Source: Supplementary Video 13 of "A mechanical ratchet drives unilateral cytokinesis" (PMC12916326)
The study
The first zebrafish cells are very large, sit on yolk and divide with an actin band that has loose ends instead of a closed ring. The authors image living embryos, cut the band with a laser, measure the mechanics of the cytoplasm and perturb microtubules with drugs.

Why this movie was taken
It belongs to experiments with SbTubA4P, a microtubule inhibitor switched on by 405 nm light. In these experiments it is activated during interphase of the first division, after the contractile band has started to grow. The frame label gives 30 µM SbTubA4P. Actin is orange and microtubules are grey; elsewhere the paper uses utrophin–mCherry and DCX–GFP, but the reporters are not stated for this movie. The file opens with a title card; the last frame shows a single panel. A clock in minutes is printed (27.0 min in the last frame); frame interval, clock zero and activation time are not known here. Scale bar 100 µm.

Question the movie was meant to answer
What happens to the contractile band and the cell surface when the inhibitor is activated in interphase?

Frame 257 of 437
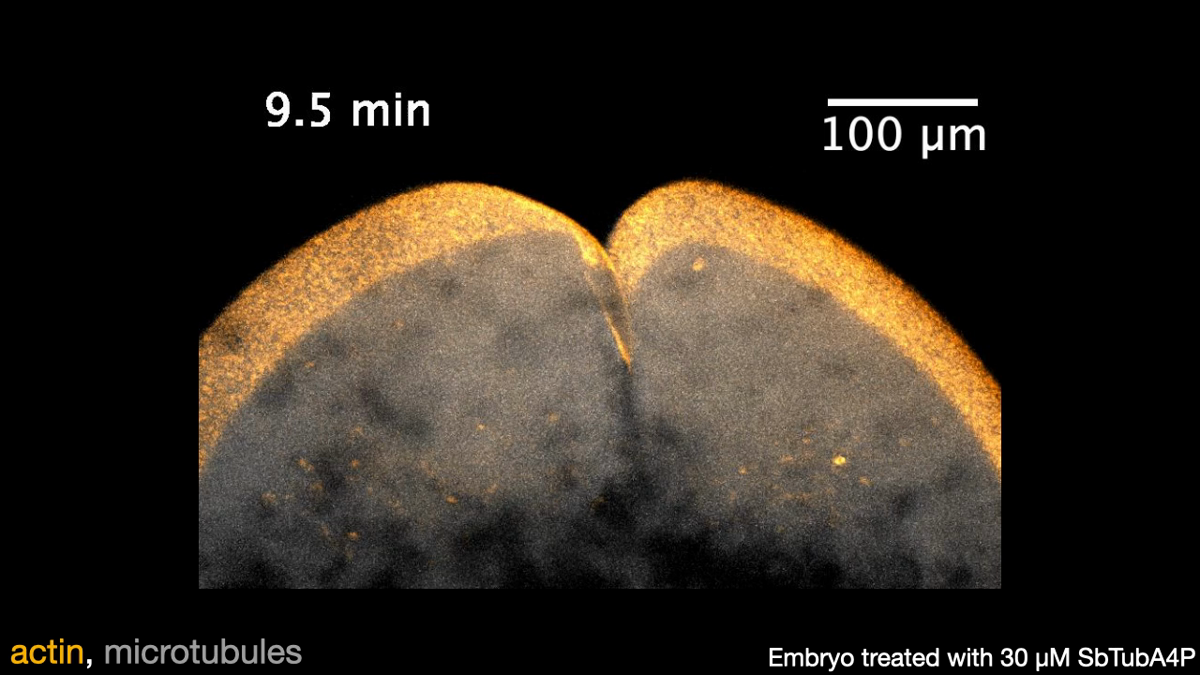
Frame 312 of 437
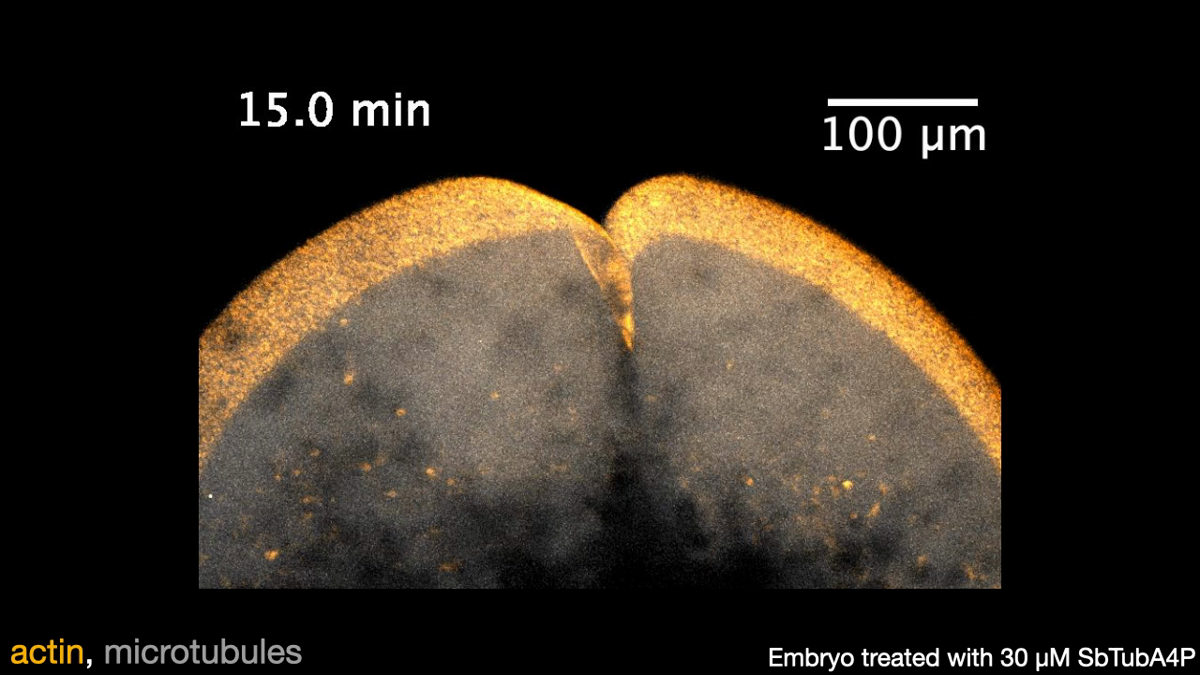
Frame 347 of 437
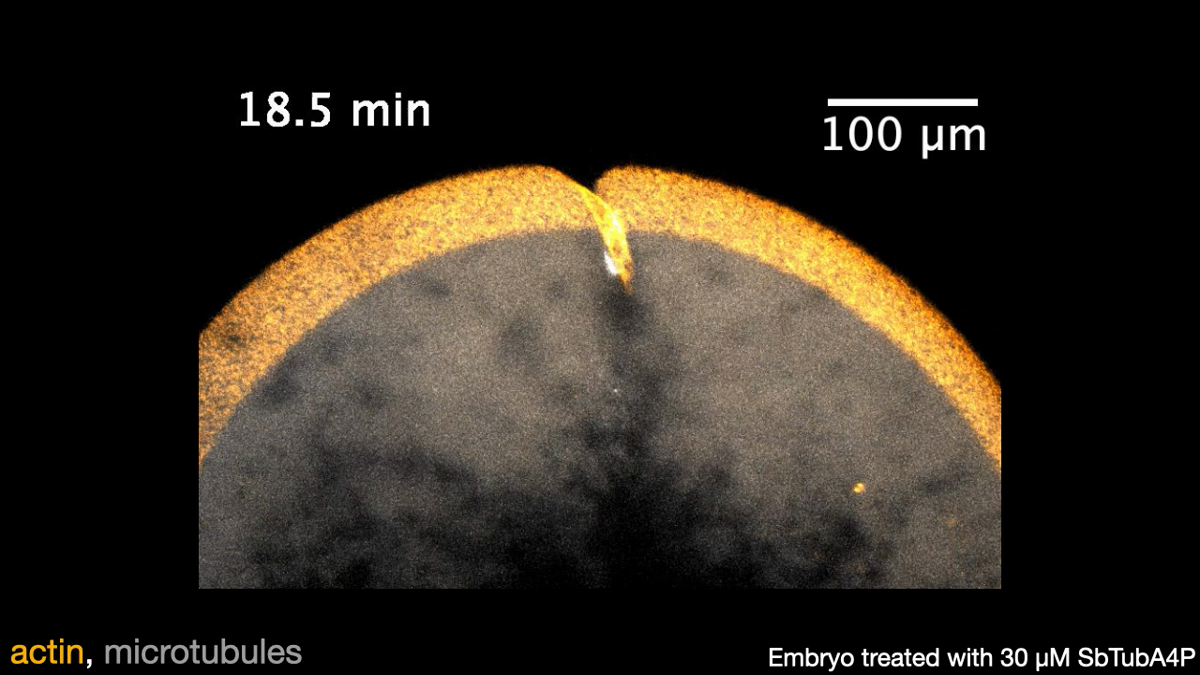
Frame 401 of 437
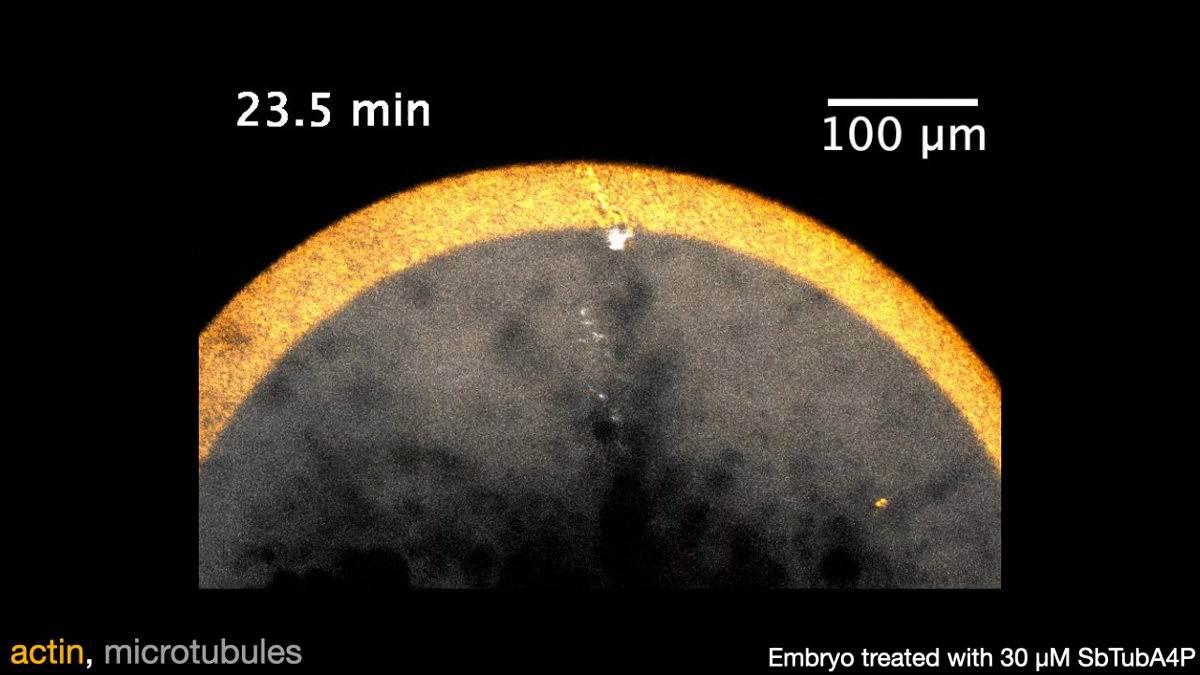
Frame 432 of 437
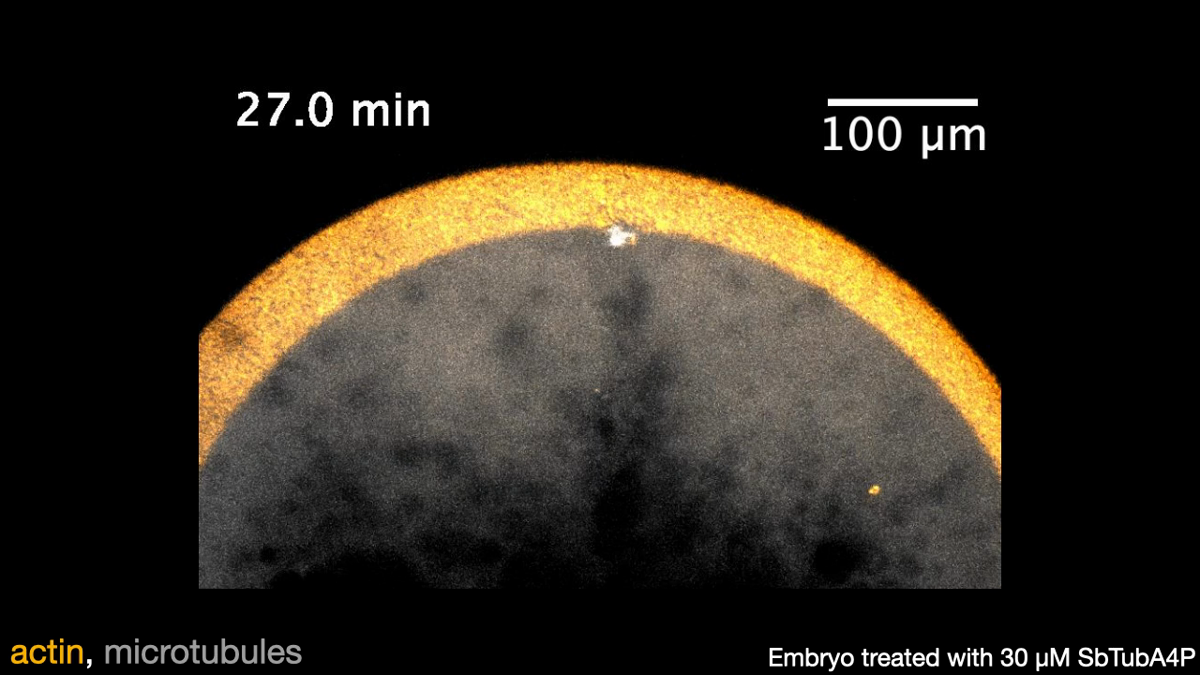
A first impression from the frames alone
A compact, very bright microtubule-reporter body forms at the collapsing furrow tip and outlasts the furrow. Seen: from about 17 min a reporter patch appears beside the actin wedge, on one side only. It brightens until it is the strongest reporter signal since the spindle-stage bodies, rides up with the tip, and is still a lobed mass of roughly 15 µm at 27 min with no radiating fibres. The last midplane bundles had vanished by 9.5 min, so it is not a simple survivor of what was visible. It appears as the mitotic actin puncta disappear. Inference: it could be remnants of the furrow microtubule array swept together by the retracting fold, a condensate or aggregate of reporter and tubulin, or furrow-associated material such as germ plasm that binds the reporter. The one-sided position and persistence under an inhibitor are not explained by the background.

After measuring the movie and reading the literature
Microtubule-label clump left where a furrow collapsed
In one zebrafish embryo whose first cleavage furrow collapsed after a microtubule drug was switched on, the microtubule label came back along the dying furrow and gathered into a lasting bright clump about 14 µm across, possibly a leftover of the microtubule bundles that normally line the furrow.

What is not tested comes first. No tubulin stain, photobleaching or 3D view is available, and the body itself was seen in one embryo. One of the two other SbTubA4P movies (Video 4) does not keep such a body: its largest midline blob is 63 px at 20 min and 1-8 px from 22 min on.

The first zebrafish furrow is flanked by a microtubule array that normally moves distally and disassembles. Here a microtubule inhibitor is switched on at the white flash at 0 min (inferred). The furrow-plane bundles fade below detection by about 8.5 min. The furrow deepens, then retreats.

The first reader's bright body is real. No bright area is detected at the tip from 7 to 17 min. Then reporter appears beside the actin wedge and grows into a lobed mass of about 165-175 µm2, some 14-15 µm across, which lasts to the end. Its colour is that of the reporter, not of saturated actin. Two details change the picture. At 18-20.5 min the label outlines both margins of the wedge before drawing together. And fine specks return in the deep midplane, then fade by 27 min. Label thus returns to several parts of the old furrow; the match of specks to old bundles is only weakly supported.

Other movies suggest an origin. In Video 8, in one interphase-arrested embryo given the same drug, a fine lattice around the band thickens into bright filaments that draw into lasting lumps. In Video 6, in one embryo without SbTubA4P, a smaller one-sided patch grows beside the retracting band, from 113 to 258 px, so the inhibitor may not be needed. In one undrugged embryo (Video 14) a compact one-sided tip body forms as later spindles disappear (by eye). Lasting lumps therefore occur in 2 of 3 other movies with a collapsing or retracting band, and in 1 of 2 with this drug.

My reading is a furrow microtubule remnant, at about 60%. That the gap is M-phase is inferred from actin puncta. Survival without label, regrowth and a tubulin-DCX aggregate cannot be separated here.

The authors print one such case without comment, in Fig. 3b at 42 min. Persistent furrow microtubule remnants are known from aurora B mutants. What is left as new is small: live return of label at a collapsing furrow under a microtubule inhibitor, and its gathering into one body, in one embryo.

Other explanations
1. New microtubule growth at the furrow after the drug weakens or M-phase ends, about 20%. For: gap with no visible precursor; onset as actin puncta fall. Against: no asters or fibres elsewhere by 27 min; deep specks fade again.
2. Aggregate or condensate of tubulin and DCX without microtubules, about 14%. For: compact, lobed, near-constant area for 6 min; not excluded without tubulin structure data. Against: Video 8 lumps come from filaments; a patch also forms without SbTubA4P in Video 6.
3. Germ plasm or other furrow material binding the reporter, about 4%. For: germ plasm is recruited to this furrow and compacted distally. Untested here.
4. Folded membrane, autofluorescence or actin colour saturation, about 2%. Against: colour test; in Video 8 lumps appear in the microtubule channel where actin is mostly depleted, though small bright actin remnants lie there too. A fold seen edge-on needs 3D data to exclude.

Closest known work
PMC2686166 (opened) is nearest: the wild-type furrow microtubule array (FMA) becomes enriched at the distal furrow and disassembles; in aurora B (cei) mutants it neither moves nor disassembles and FMA remnants persist. Same: furrow microtubule remnants outlasting their time in early zebrafish. Differs: fixed tubulin stain and a kinase mutant; no drug, live return of label or gathering by a collapsing band. That is all that is left as new, in 1 embryo.
PMC12916326 (source, opened): Fig. 3b shows clumps without comment.
PMC5507856 (opened): GFP-DCX exchanges quickly and nearly completely on microtubules and DCX slightly lowers tubulin turnover, in COS-1 cells. Same: reporter behaviour; supports brightness changing without new tubulin. Differs: no embryo, furrow or clump.
PMC3630083 (opened): germ plasm particles at microtubule tips, less clustered in nocodazole; bears only on rival 3.
PMC7726794 (not opened, abstract): DCX mediates microtubule nucleation and stabilisation, so the reporter could itself protect bundles.

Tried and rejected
Actin colour saturation: rejected. Splice or display change at onset: no jump except the flash, smooth cytoplasm level. First Video 6 measure missed the patch because its window started too low; redone with a correct window, and the patch grows. Shift test of specks on old bundles: weak, not used as proof. Video 4: gain display saturated; background subtraction shows a faint line and transient dots, and blob size confirms no lasting body, which speaks against a general effect. Fig. S3c,d single planes show no obvious body, but end at 36 min, when the Video 6 patch is just forming. Video 14 furrow areas are confounded by the actin rim overlay, so that comparison is by eye. The SbTub source paper was not found. A further literature search found no closer case.

